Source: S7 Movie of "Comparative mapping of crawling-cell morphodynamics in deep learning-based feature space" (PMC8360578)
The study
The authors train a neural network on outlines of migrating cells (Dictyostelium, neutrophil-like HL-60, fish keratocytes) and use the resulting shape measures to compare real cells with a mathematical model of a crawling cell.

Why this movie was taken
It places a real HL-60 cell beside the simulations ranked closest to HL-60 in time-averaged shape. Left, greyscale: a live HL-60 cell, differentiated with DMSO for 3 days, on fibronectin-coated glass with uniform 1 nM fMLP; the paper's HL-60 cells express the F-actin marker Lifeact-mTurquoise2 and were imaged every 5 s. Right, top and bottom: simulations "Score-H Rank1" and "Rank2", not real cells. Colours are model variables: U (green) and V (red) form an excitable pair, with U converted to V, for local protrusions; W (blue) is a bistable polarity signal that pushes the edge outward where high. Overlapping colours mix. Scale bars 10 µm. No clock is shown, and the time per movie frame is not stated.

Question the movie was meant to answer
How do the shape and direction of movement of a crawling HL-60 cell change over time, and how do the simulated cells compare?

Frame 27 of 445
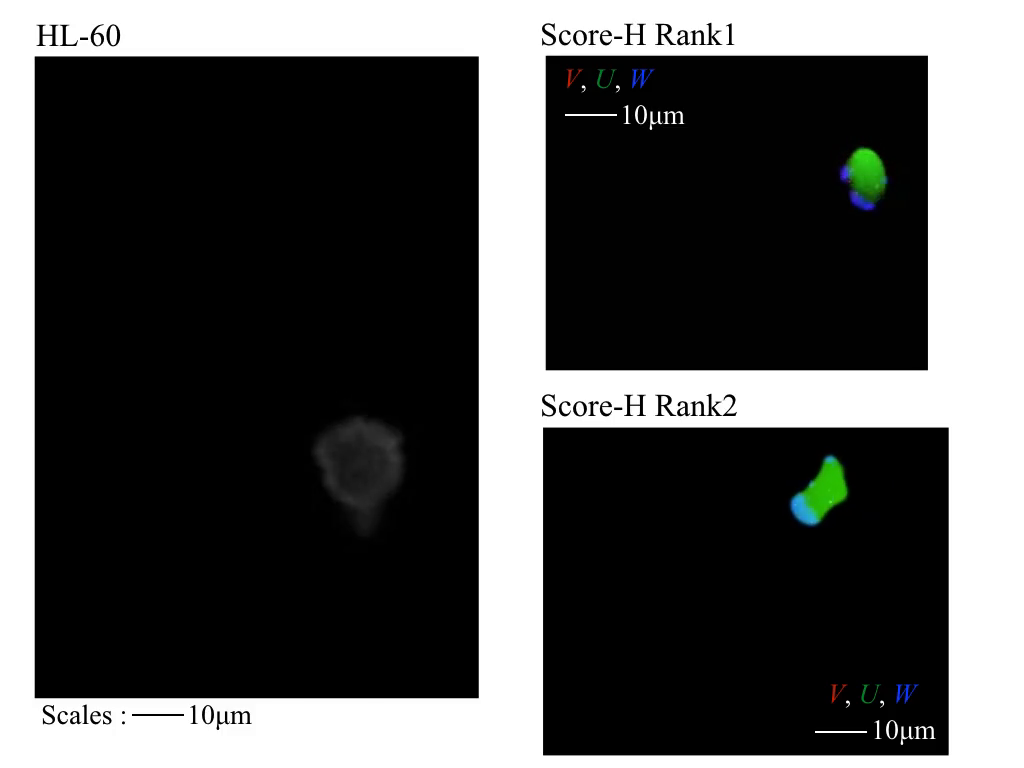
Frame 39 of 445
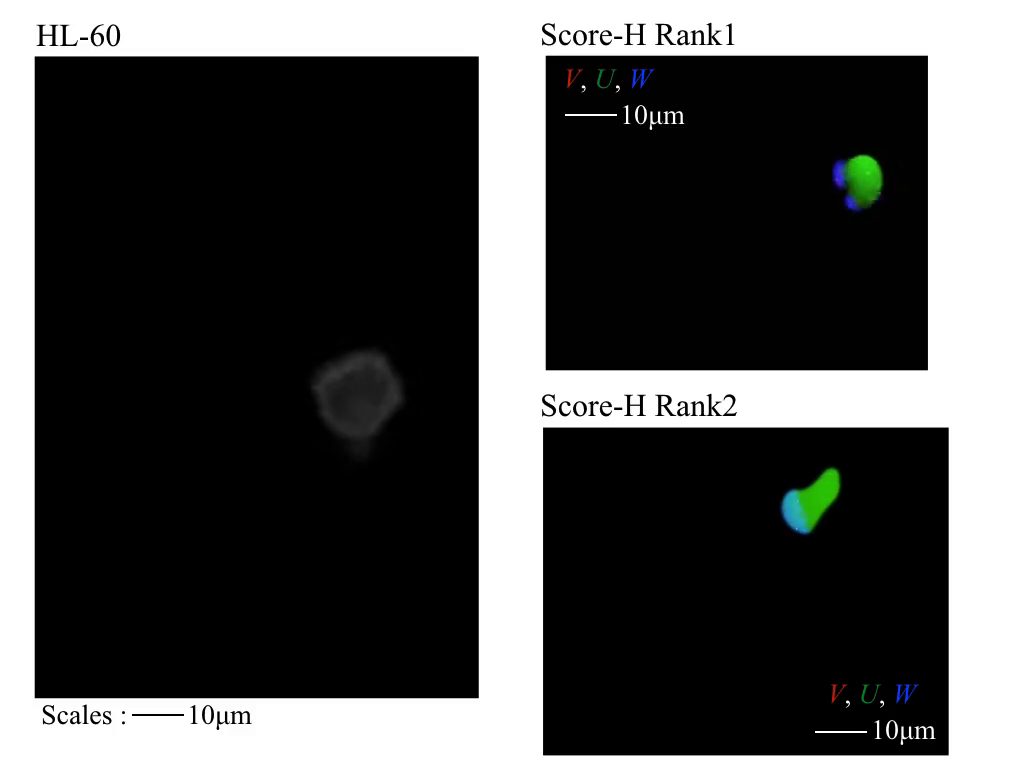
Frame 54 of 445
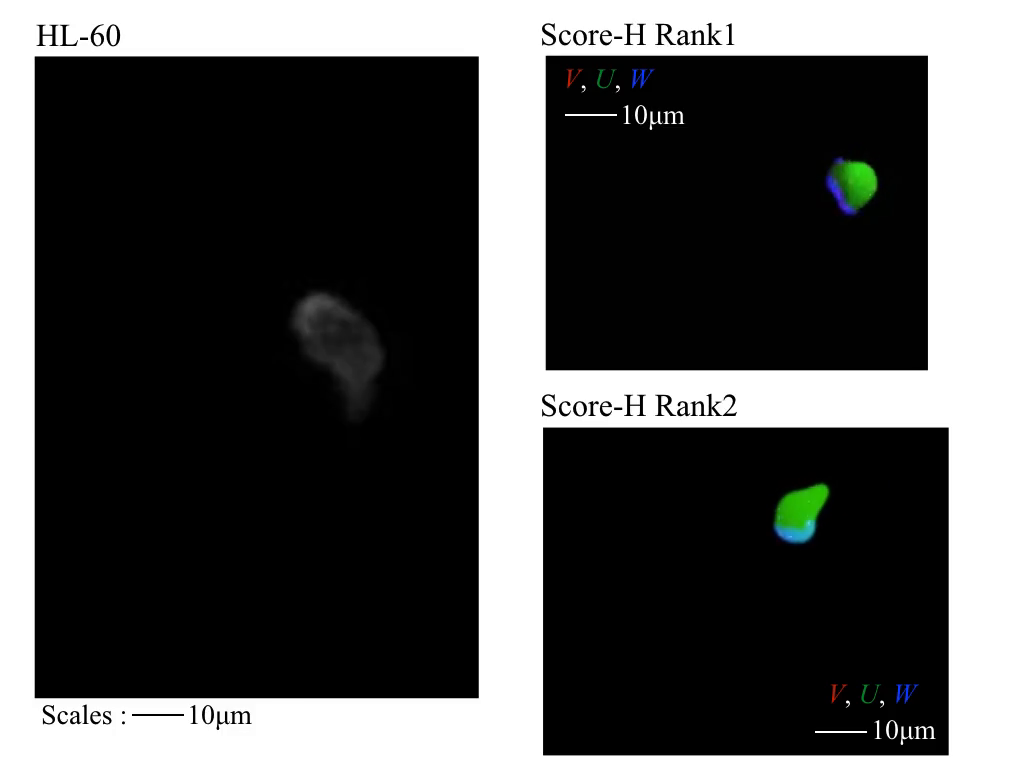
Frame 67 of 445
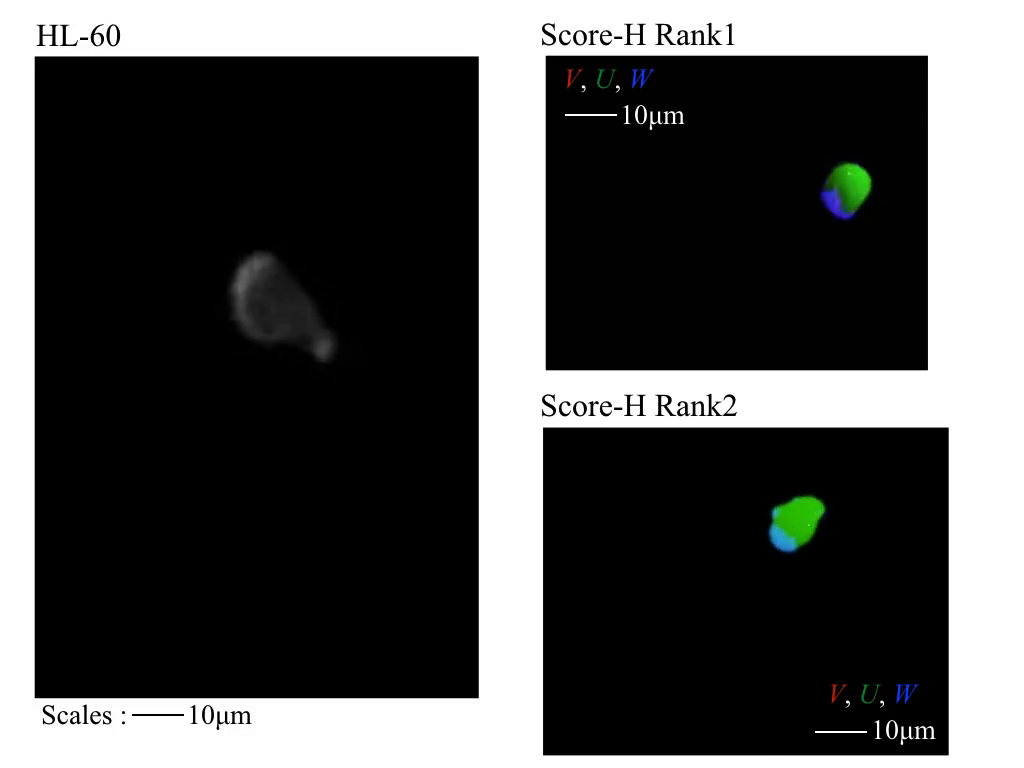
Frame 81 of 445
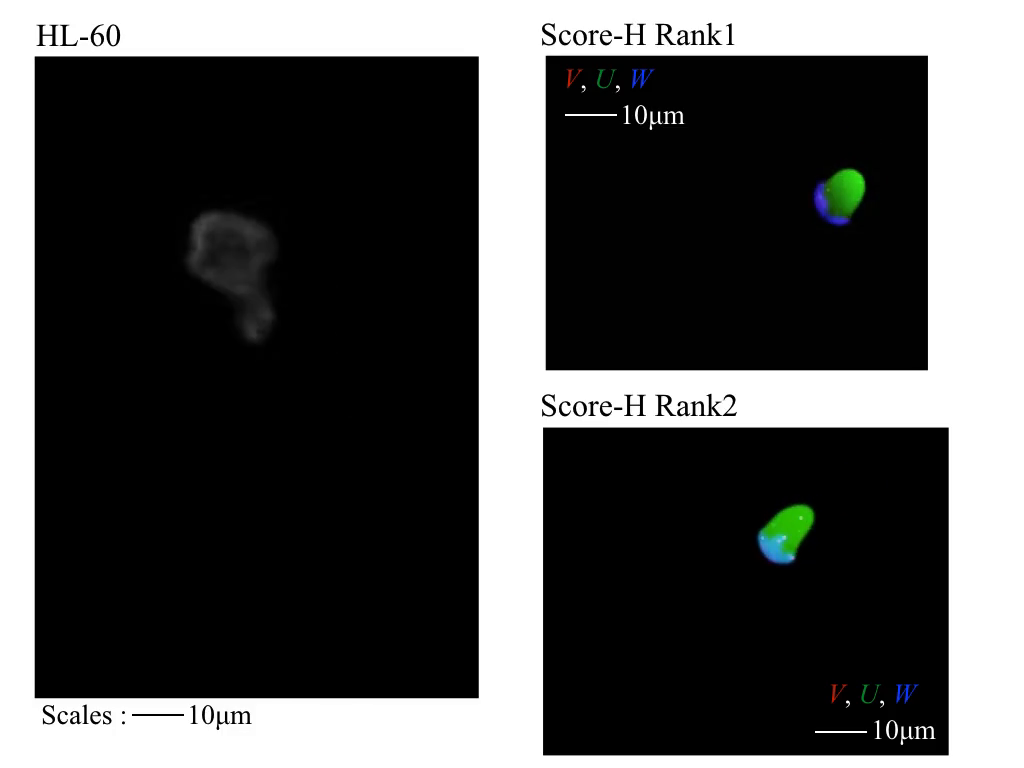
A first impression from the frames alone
In the models, the tail is often a defeated front, whereas the HL-60 tail keeps its identity. Seen: in Rank2 the W-positive upper tip at 26-27 loses W and is the tapering rear by 39; at 165 the W-positive tip of the losing flank domain later joins the rear; in Rank1 a W lobe at 254-267 loses W and becomes the U-rich rear by 275. The HL-60 tail stays one continuous structure through its turns, with no front-like phase visible. Inference: the models make tapered, tailed outlines by front turnover, whereas neutrophil-like cells are known to maintain a Rho/myosin rear. A similar average shape could therefore come from a different history, which a time-averaged shape score would not detect.

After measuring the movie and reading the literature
Model tails are sometimes failed fronts
In simulated crawling cells about half of failed side-fronts end up at the tail, which is no more often than neighbouring edge does; the one real HL-60 cell beside them mostly keeps a single tail, but over only 57 images, and a second HL-60 cell from the same paper reverses and loses its tail.

Two tests came out against the claim. First, failed fronts are not a special source of tails in the models. In 7 simulated cells from four movies, 49 of 92 dying W domains ended at the rear, against about 47 expected from ordinary edge at the same front-back position. Second, the steady HL-60 tail is seen in 1 of 2 HL-60 cells, and the size of that contrast depends on how tightly the cell is outlined.

The events themselves are real, 3 of 3. In Rank2 a W-positive tip splits from the front, loses W by frame 29 and tapers into the rear by 39; a second flank domain shrinks to a tip and joins the rear by about 183. In Rank1 a lobe that appears at 247 is dark by 275 and becomes the rear. But most model tails are edge the main front left behind, as in any gliding cell, and some rear W is a tail lighting up and going out.

The HL-60 panel holds 57 distinct images and freezes from frame 114, with 6.2 cell diameters of travel and a net turn of 72 degrees. Its tail site is kept in 5 of 5 independent windows, or 4 of 6 with the tightest mask; Rank1 gives 2 of 4 and Rank2 3 of 7. The HL-60 cell in S1 Movie gives 2 of 10, or 6 of 11 with the tightest mask. That cell plainly repolarises: heading swings from 156 to -29 degrees in ten frames, the tail vanishes, a bright front grows on that side and a new tail appears at the top. Whether the new tail was the old front depends on the tracking frame, so I claim only that tail identity was lost.

Mechanism is inferred, not tested. The paper describes a fixed W pool in which one protrusion survives, and retraction from area conservation without regulated contractility, with too many tail pseudopods relative to Dictyostelium. Fig 2B appears to picture a losing tip becoming the tail. Fig 4B plots a continuous HL-60 rear ridge beside a broken simulated one, although the text says the features are well recapitulated. That ridge difference is the best remaining support for the first reader's contrast. Published HL-60 work allows both behaviours: strong rears resist new inputs, weak rears reverse. What is left is a population test of tail retention at matched turning, which two cells cannot provide.

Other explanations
1. HL-60 cells hold a committed Rho/myosin rear that the model lacks (about 35% as a population statement; not excluded).
For: Fig 4B plots a continuous HL-60 curvature ridge for about 1000 s and a weaker, broken one for the Rank1 simulation; strong HL-60 rears are refractory.
Against: 1 of the 2 HL-60 cells seen. In S1 heading is 156 degrees at frame 91 and -29 at 101; the lower-right tail seen at 85-90 is gone by 95, a Lifeact-bright front grows on the lower right at 104-116, and a new tail is at the top by 130-135. Whether the new tail is the old front is unresolved: centroid-frame back-trace puts it at the 82nd front-axis percentile with rim 1.9x median at frame 86, lab-frame back-trace at 58th and 0.51. The cell also reaches the top of its field at 90-95.
2. Geometry: front-derived edge reaches the rear after about one body length (about 85% as the reason for most recent-W tails). Supported by both nulls. Does not by itself make lobes.
3. Rearmost-point jitter and mask choice. Partly true: Rank1 changes with tail definition (0.82 vs 0.57 at turns <20 degrees) and both HL-60 scores change with mask threshold.
4. Tail-born pseudopods rather than defeated fronts: 2 of 9 S7 Rank2 lobe-to-tail cases were born in the rear 15%, 3 of 8 at another threshold.
5. Splice or display artefact in the simulations: unlikely (<3%); panels change until the final hold. HL-60 duplicates and freeze are real.

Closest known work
PMC8360578 (source, opened) is nearest. Same: losing fronts go to the rear, one front wins, no regulated contractility, excess tail pseudopods, time order ignored. Differs: speaks of tail-to-front in Dictyostelium and calls HL-60 dynamics well recapitulated. Left as new: only the counts here, and the remark that Fig 4B's two rear ridges differ.
PMC8595366 (passages read): polarised neutrophils often U-turn with the original front; strong HL-60 rears are refractory through myosin II, weak ones reverse. Same: accounts for a stable and a reversing HL-60 cell. Differs: optogenetics in channels, no simulation.
PMC10553818 (passages read): HL-60 backs are relatively insensitive to PI3K input; two sites give one winner. Differs: passages read do not follow a losing front into a tail.
PMC7465517, PMC7877599, PMC6926487 (abstract openings only): Dictyostelium pseudopod memory and WASP keeping Rac from the rear.

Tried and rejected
Tail age by last W contact, the first reader's proposed check: not decisive, since a gliding teardrop has a front-derived tail; in the ellipse null the rear pole was never tagged, so it also depends on rear shape.
Lobe-to-tail counts as evidence of a special route: rejected after the position-matched null (49 of 92 against about 47).
HL-60 'kept better than either simulation': narrowed after non-overlapping windows and three mask thresholds.
Lifeact as a front marker for the HL-60 tail: rejected, as the trailing tip is itself bright at 5-9, 61-67 and 83-93.
Dictyostelium S6 real-cell retention (0.38): not used, heading noise extreme (2195 degrees total turning).
Nocodazole real cell: mostly duplicate or held frames and a saturated silhouette; S10 Rank2 simulation not measured.
Domain tracking can carry an identity through splits (Rank2 tracks 1-167 and 147-408), so counts are approximate.
Not possible here: front and rear markers in HL-60, raw simulation fields, the authors' 23 HL-60 series.

